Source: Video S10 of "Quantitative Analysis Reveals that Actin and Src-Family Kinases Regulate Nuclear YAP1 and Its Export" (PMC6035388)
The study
The authors use photobleaching and mathematical modelling to measure how the transcriptional regulator YAP1 moves, binds and shuttles between nucleus and cytoplasm in normal and cancer-associated mouse mammary fibroblasts, and test the roles of actin, Src-family kinases and YAP1 phosphorylation.

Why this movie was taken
It is a fluorescence recovery after photobleaching (FRAP) test in CAF1 cells (cancer-associated fibroblasts) expressing EYFP-tagged YAP1. Top row: YAP1 with tyrosine 357 mutated (Y357F). Middle: YAP1 with 300 nM dasatinib (Abl/Src-family kinase inhibitor). Bottom: YAP1 with 100 nM latrunculin B (disrupts actin). Left: EYFP in greyscale; right: the same images in pseudocolour (scale not given; probably blue low, red high). The circle should mark the bleached nuclear region. Three images precede a 2.9 s bleach, then one every 60 ms; the printed clock runs 0 to 17.79 s. Confocal, scale bar 4 µm. Nucleoli lack clear YAP1 signal. No untreated unmutated control is shown.

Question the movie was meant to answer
After bleaching a nuclear spot, does YAP1 fluorescence return there, how fast, and does this differ between the three conditions?

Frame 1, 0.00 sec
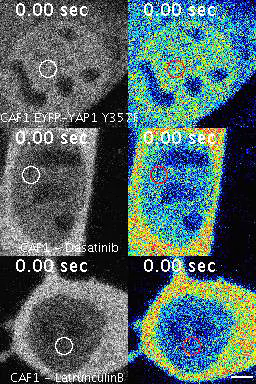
YAP1 is a transcriptional co-activator that shuttles through nuclear pores. In the nucleus it binds DNA mainly through TEAD partners, and LATS-dependent phosphorylation favours its retention in the cytoplasm. In many cells, actin tension and Src-family kinases promote its nuclear activity. These fibroblasts are therefore at a steady state set by import, export and binding, and a fixed picture cannot show how fast molecules move within it. Bleaching a nuclear spot will destroy fluorescence there without removing protein, so any return must come from unbleached YAP1 diffusing in, slowed by however long molecules stay bound.

Before the bleach, the three cells already partition YAP1 differently. Y357F YAP1 is about as high in the nucleoplasm as in the brightest cytoplasm beside it, clearly higher than in the rest of the visible cytoplasm, and low in the nucleoli. In the dasatinib cell, the nucleoplasm holds only a little over half the cytoplasmic signal. The latrunculin nucleus is poorer still, at about 40% of its cytoplasm, and its cell has a rounded body with thin processes, consistent with loss of actin support. Lower nuclear YAP1 could reflect less import, more export or less nuclear retention. Without an untreated control, and with one cell per condition, I can't assign these differences to the treatments. The circled regions still match the surrounding nucleoplasm to within about a tenth, as expected before bleaching.

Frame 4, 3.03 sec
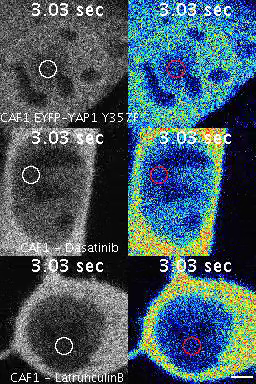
The bleach has destroyed EYFP fluorescence while YAP1 kept moving, so the loss has already spread beyond the target in all three nuclei. It is deepest at the circle and grades outward over several micrometres. In the Y357F cell, the circle keeps about a third of its starting signal, nucleoplasm 2–4 µm away a little over half, and distant nucleoplasm over four fifths. In the dasatinib and latrunculin cells, the circle keeps nearly half and the nucleoplasm just around it barely more, so the spot has no clear edge. Even so, their loss is one-sided: the half of the nucleus around the spot is darkest, and the far side keeps about four fifths.

Probably, during the 2.9 s bleach, bleached molecules diffused out while fluorescent ones moved in and were bleached in turn, which implies a substantial mobile nuclear pool. Stray laser light could also widen the dark zone. Cytoplasmic YAP1 has dimmed by less than a tenth around the dasatinib and latrunculin nuclei, so exchange through nuclear pores has not evened out the loss on this timescale.

The deeper, sharper dip in Y357F could mean slower movement or more binding than in the drug-treated cells. Nuclear size alone is a poor explanation, because the dasatinib nucleus is about as large. Recovery cannot yet be judged.

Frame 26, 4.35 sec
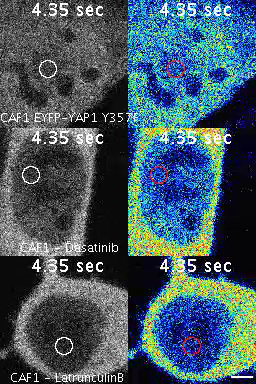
Unbleached YAP1 is refilling the bleached spots from the surrounding nucleoplasm in all three cells. Measured against distant nucleoplasm in the same nucleus, where the prebleach ratio counts as 1, the Y357F circle climbs from about 0.36 to 0.62 over these 1.3 s, the dasatinib circle from about 0.62 to 0.74, and the latrunculin circle from about 0.59 to 0.77. The Y357F spot now approaches the nucleoplasm immediately around it, but that surrounding zone is itself depleted, so a broad dip several micrometres wide remains. The nucleoli stay dark and stand out more clearly as the nucleoplasm between them fills.

Distant nucleoplasm dims slightly as the spots brighten, as expected if fluorescent molecules leave it to fill the dip. Movement over a few micrometres in about a second suggests that much of the nuclear YAP1 is diffusing or bound only briefly.

Both drug-treated cells keep a sharp step between cytoplasm and nucleus, so import has visibly added little. This fits mixing within the nucleus being faster than exchange through pores, although these nuclei were already YAP1-poor before bleaching. The noise and different starting gradients prevent ranking the three rates from this interval.

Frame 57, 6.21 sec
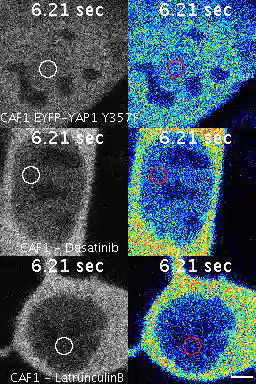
YAP1 keeps mixing within all three nuclei, but more slowly now that the gradients driving it are shallower. Relative to distant nucleoplasm, the Y357F circle rises from about 0.62 to 0.78 of its starting ratio, the dasatinib circle from about 0.74 to 0.85, and the latrunculin circle from about 0.77 to 0.83. The remaining dip is hard to see in a single noisy frame, yet in Y357F the nucleoplasm within about 4 µm of the spot is still some 15% low. Most of what is left is therefore a broad, shallow depression rather than a dark spot.

That shape matters for binding. YAP1 held on chromatin for many seconds would leave a dark patch with the outline of the bleach. A wide depression that fills with its surroundings instead points to mostly mobile molecules evening out across the nucleus, though some slower exchange at binding sites could contribute. The dark patches that stay put in the dasatinib nucleus are steady and probably nucleolar, reflecting low YAP1 rather than unfinished recovery.

Both drug-treated nuclei keep their step to the brighter cytoplasm and do not brighten as a whole, so import still adds no visible net fluorescence. Because the bleach depleted each nucleus's fluorescent pool, recovery need not return to the starting level even if no YAP1 is immobile.

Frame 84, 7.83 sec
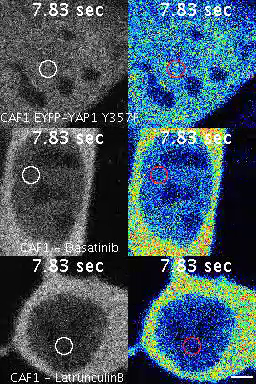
YAP1 is still evening out inside the nuclei, now slowly enough that single frames hide it in the noise. Relative to distant nucleoplasm, the Y357F circle rises from about 0.78 to 0.85 and the dasatinib circle from about 0.85 to 0.92. In the latrunculin nucleus, the circle itself shows no clear change, but the nucleoplasm just around it continues upward. Distant nucleoplasm keeps dimming in all three cells. Part of this is probably the other side of mixing, because fluorescent molecules that spread into the dip leave the far side poorer. The distance involved has grown: the spot is now filled from most of the nucleus rather than from its immediate surroundings, which naturally takes longer.

Exchange between compartments remains the slower process. Both drug-treated nuclei keep their step to the brighter cytoplasm and grow slightly dimmer as a whole, so any import of fluorescent YAP1 is outweighed by losses, probably including bleaching from the repeated imaging. The step partly predates the bleach, so it need not disappear even after full exchange. In the Y357F cell, nucleus and cytoplasm are too similar in brightness to judge import by eye.

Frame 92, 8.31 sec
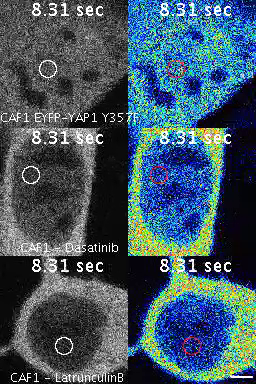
YAP1 shows no change in the circles over this half second beyond the flicker between neighbouring frames. The interval is too short to catch the slow mixing that continues. Early in the recovery a similar interval was long enough for visible refilling in the Y357F cell, so the rate has fallen steeply, but the Y357F circle still sits about 14% below distant nucleoplasm when frames are averaged.

The nucleoli in the Y357F nucleus, and the probable nucleoli in the dasatinib nucleus, keep their places and stay dim while the nucleoplasm around them evens out. The latrunculin nucleus also holds two faint YAP1-poor patches beside its spot, present before the bleach and probably nucleolar too. Their low signal is therefore a steady distribution, not a leftover of the bleach. Probably YAP1 finds few binding partners in these dense, RNA-rich bodies or is partly excluded from them.

The latrunculin nucleus remains dim inside its brighter cytoplasm, with no visible import. The side that was bleached is still a little darker than the far side, so its mixing is not finished either.

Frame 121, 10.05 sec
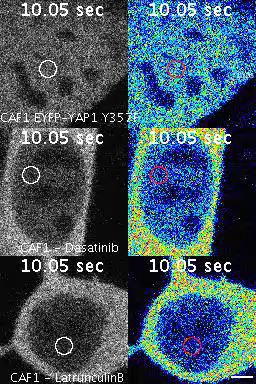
YAP1 is completing its spread across the Y357F and dasatinib nuclei as a slow tail to the early refilling. Over these 1.7 s the Y357F circle climbs from about 0.86 to 0.93 of its starting ratio to distant nucleoplasm. In the dasatinib cell, the circle holds near 0.9 while the nucleoplasm around it rises to about 0.97. The latrunculin circle stays near 0.87, and its surroundings rise slightly.

A slow tail could come from YAP1 leaving long-lived chromatin sites or from fluorescence travelling across the whole nucleus. The pattern favours the second explanation here: the Y357F spot and the nucleoplasm a few micrometres outside it rise together and now differ little, whereas a long-bound pool should leave the spot itself lagging. Most YAP1 binding, probably through TEAD, is therefore brief, although a small long-bound fraction could still hide in the noise. In human epithelial cells, single YAP molecules mostly stay on DNA for around 0.5–1 s, with a minority bound for tens of seconds (PMC12293108).

Both drug-treated nuclei keep their step to the brighter cytoplasm, so exchange through pores still brings no visible net gain. The nuclei and nucleoli hold their positions, so cell movement is not carrying fresh nucleoplasm into the circles.

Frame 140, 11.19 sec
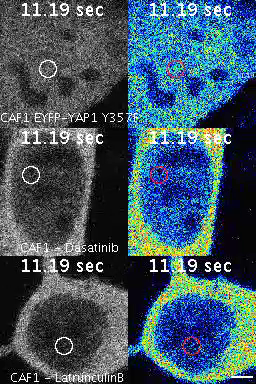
YAP1 is close to evenly mixed in the Y357F and dasatinib nuclei, and over this 1.1 s the circles barely change. Both now lie within about 5–7% of distant nucleoplasm relative to their starting ratios, which is less than the noise of a single frame. The latrunculin circle and the nucleoplasm around it remain about a tenth below the far side, so a faint gradient survives there.

About 8 s after the bleach, both drug-treated nuclei still show the step to brighter cytoplasm and gain nothing from it. Their nucleoplasm is in fact fading slowly, by roughly 1% per second, and the latrunculin cytoplasm fades nearly as fast. This is probably bleaching from the repeated imaging, and it can mask a slow import. The dasatinib cytoplasm fades less than its nucleus, perhaps because it is continuous with a large cytoplasmic reservoir outside the imaged field, while the nucleus must rely on exchange through pores. Measuring that exchange would need a longer recording, or continuous bleaching of one compartment while watching the other. This spot bleach mainly tests movement and binding within the nucleus.

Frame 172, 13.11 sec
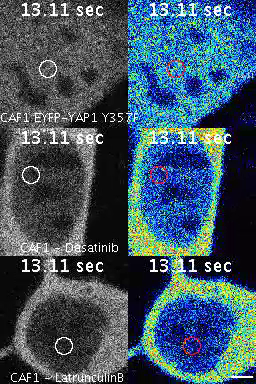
YAP1 is now near a level distribution, and over these 1.9 s the circles do not change measurably against distant nucleoplasm in any of the three cells. The Y357F and dasatinib circles stay within a few percent to a tenth of it, and the latrunculin circle about a tenth below.

About 10 s have passed since the bleach, so two timescales stand apart. Most mixing within the nucleus took the first few seconds, with a tail lasting several more, whereas the drug-treated nuclei still show no net gain from their brighter cytoplasm and continue to fade slightly, probably through imaging.

The latrunculin cell adds a clue. The remaining deficit is shared by its spot and the nucleoplasm for a few micrometres around it, without a darker centre. YAP1 held in place should have left the circle, where the bleach was strongest, darker than its surroundings. This fits mostly mobile YAP1 whose loss spread during the bleach and has since been nearly levelled, although a weak nuclear signal limits how small a bound pool could be seen.

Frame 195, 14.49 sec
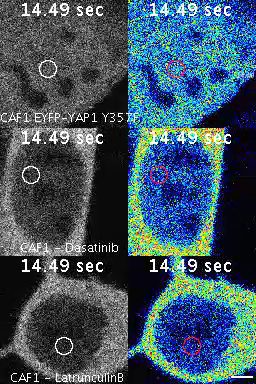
YAP1 stays nearly level in the Y357F and dasatinib nuclei, with the circles about 3–5% below distant nucleoplasm relative to their starting ratios. The latrunculin circle fluctuates a little upward, but the nucleoplasm around it does not, so this may be noise. The nucleus stays dim inside its brighter cytoplasm. This adds no new kinetic phase, so the useful information still lies in the earlier refilling, which had a half-time of roughly 2 s in the Y357F cell.

That refilling can be read in two ways. The circle is about 3 µm across, and inert EGFP trimers, similar in mass to EYFP-YAP1, diffuse at about 24 µm²/s in human cell nuclei (PMC2660426), fast enough to cross it in well under a second. The Y357F dip took longer to fade, so brief, repeated binding may slow YAP1, perhaps to TEAD on chromatin. In human epithelial cells, nuclear YAP moves at an effective 3.6 µm²/s (PMC12293108), which fits that idea. However, the dip was wider than the circle, and refilling from farther away also takes longer. Separating these needs the measured bleach profile and a model, which the late frames can't replace.

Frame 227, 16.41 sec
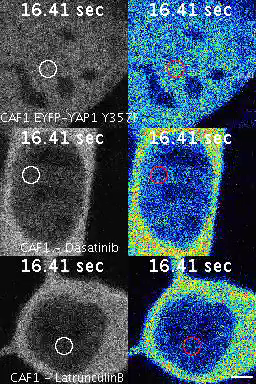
YAP1 is now evenly mixed in the Y357F and dasatinib nuclei: averaged over neighbouring frames, both circles have reached the same ratio to distant nucleoplasm as before the bleach. The brightness inside the Y357F circle in single frames is still dominated by flicker. The latrunculin circle and its surroundings stay several percent below the far side. About 13 s after the bleach, the slow tail of recovery has run out in the first two cells.

What persists is each cell's compartment balance, and it bears on how Src-family kinases might act. If dasatinib worked only by preventing phosphorylation of Y357, the Y357F mutant should distribute much like YAP1 in dasatinib. Instead, Y357F YAP1 remains similar in nucleus and cytoplasm, while the dasatinib nucleus is YAP1-poor, as it was before bleaching. Dasatinib may therefore act partly by other routes. In other cells, Src-family kinases also phosphorylate YAP at Y341 and Y394, and restrain LATS (PMC7352956). Either route, or reduced adhesion and actin tension, could lower nuclear YAP1 without involving Y357. Cell-to-cell variation could also explain the difference, and a steady distribution cannot separate altered import from altered export.

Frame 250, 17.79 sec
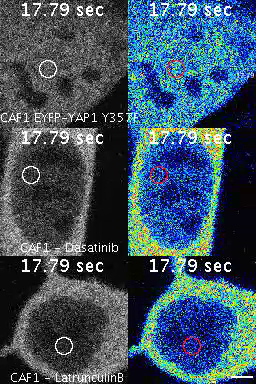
YAP1 ends the movie evenly mixed in the Y357F and dasatinib nuclei, with no change over the last 1.4 s beyond noise. The nucleoli stay dim, and both drug-treated nuclei keep their step to the brighter cytoplasm.

Nearly 15 s after the bleach, the Y357F and dasatinib circles have regained their full starting ratio to distant nucleoplasm, and the latrunculin circle more than nine tenths. Recovery had a half-time of about 2–3 s in each cell and then a tail of several seconds, as fluorescence spread across the whole nucleus. Most nuclear YAP1 is therefore mobile, and any binding to chromatin partners is probably brief. Neither mutating Y357, nor dasatinib, nor latrunculin leaves a visible pool fixed within the spot.

Full relative recovery came without full absolute recovery. All three nuclei remain dimmer than at the start, because the bleach and repeated imaging destroyed part of each fluorescent pool and import did not replace it within 15 s.

The three half-times are too close, for single noisy cells, to rank. A real difference may lie instead in the depth and sharpness of the initial dip, which was greatest in Y357F. Settling that needs many cells, compared with untreated, unmutated YAP1.

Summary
YAP1 shuttles through nuclear pores and binds chromatin partners such as TEAD, so a steady distribution hides constant movement. At 0.00 s, Y357F YAP1 was as high in the nucleus as in the brightest cytoplasm or higher, whereas the dasatinib and latrunculin nuclei held only about 55% and 40% of their cytoplasmic signal. By 3.03 s, just after the bleach, the loss had spread beyond the circle in all three cells: deep and fairly sharp in Y357F, shallower, blurred and one-sided in both drug-treated nuclei. Probably, mobile molecules had exchanged during the 2.9 s bleach. Unbleached YAP1 then refilled all three spots from the rest of the nucleus, with a half-time of about 2–3 s and a tail lasting to about 10–16 s, while distant nucleoplasm dimmed. The nuclei ended dimmer than before bleaching. Both drug-treated nuclei kept their step to the brighter cytoplasm and faded slowly, so pore exchange brought no visible net refilling.

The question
Fluorescence does return, in all three conditions. Relative to distant nucleoplasm and the prebleach ratio, the circles rise from about 0.36 (Y357F), 0.62 (dasatinib) and 0.59 (latrunculin) at 3.03 s to about 0.8 at 6.21 s, and end near 1.0, 1.0 and 0.95. Half-times are about 2.1 s, 2.7 s (95% range 2.2–3.5) and 2.1 s (1.6–2.8). Most nuclear YAP1 is therefore mobile, although a small bound fraction could hide in the noise. The low final brightness reflects fluorescence lost to the bleach and to imaging, not an immobile pool. A difference in speed between conditions is not shown: with one noisy cell each, the half-times overlap, and an untreated CAF1 cell with unmutated YAP1, in another movie of the study, gives about 2.2 s. In the same study's control cells, free EGFP evens out with a half-time of about 0.5 s and a histone spot hardly recovers, so YAP1 behaves as mobile but slowed.

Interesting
1. Dasatinib does not resemble Y357F: its nucleus is YAP1-poor before bleaching, while the mutant is not. Dasatinib may act beyond Y357, for example through other YAP1 tyrosines, adhesion, actin or LATS. Confidence is low with one cell each. Treating Y357F cells with dasatinib, and measuring nuclear-to-cytoplasmic ratios in many cells, would test this.

2. The bleached spot is blurred in both drug-treated cells, keeping about 0.9 of the signal fraction left in the nucleoplasm just outside it, but distinct in Y357F, at about 0.55. In other movies of the study, untreated CAF1 cells expressing unmutated YAP1 give about 0.63, the TEAD-binding mutant S94A 0.85–0.94, and free EGFP 0.97. The drugs may therefore weaken chromatin binding while Y357F keeps it. Nuclear size is an unlikely cause, because the dasatinib nucleus is as large as the Y357F one. Confidence in the pattern is moderate, in the cause low. Many cells per condition, and S94A YAP1 with and without each drug, would test it.

3. The drug-treated nuclei fade after the bleach instead of refilling: over the recovery the dasatinib nucleus loses about 18% while its cytoplasm loses about 5%, and the latrunculin nucleus and cytoplasm each lose about 13–14%. Imaging loss is the likely cause, with the dasatinib cytoplasm perhaps resupplied from outside the field, since a free-EGFP nucleus fades too. Net export of YAP1 is possible. Confidence in the fading is high, in the cause low. Imaging unbleached cells at the same rate, with and without export inhibition, would test it.

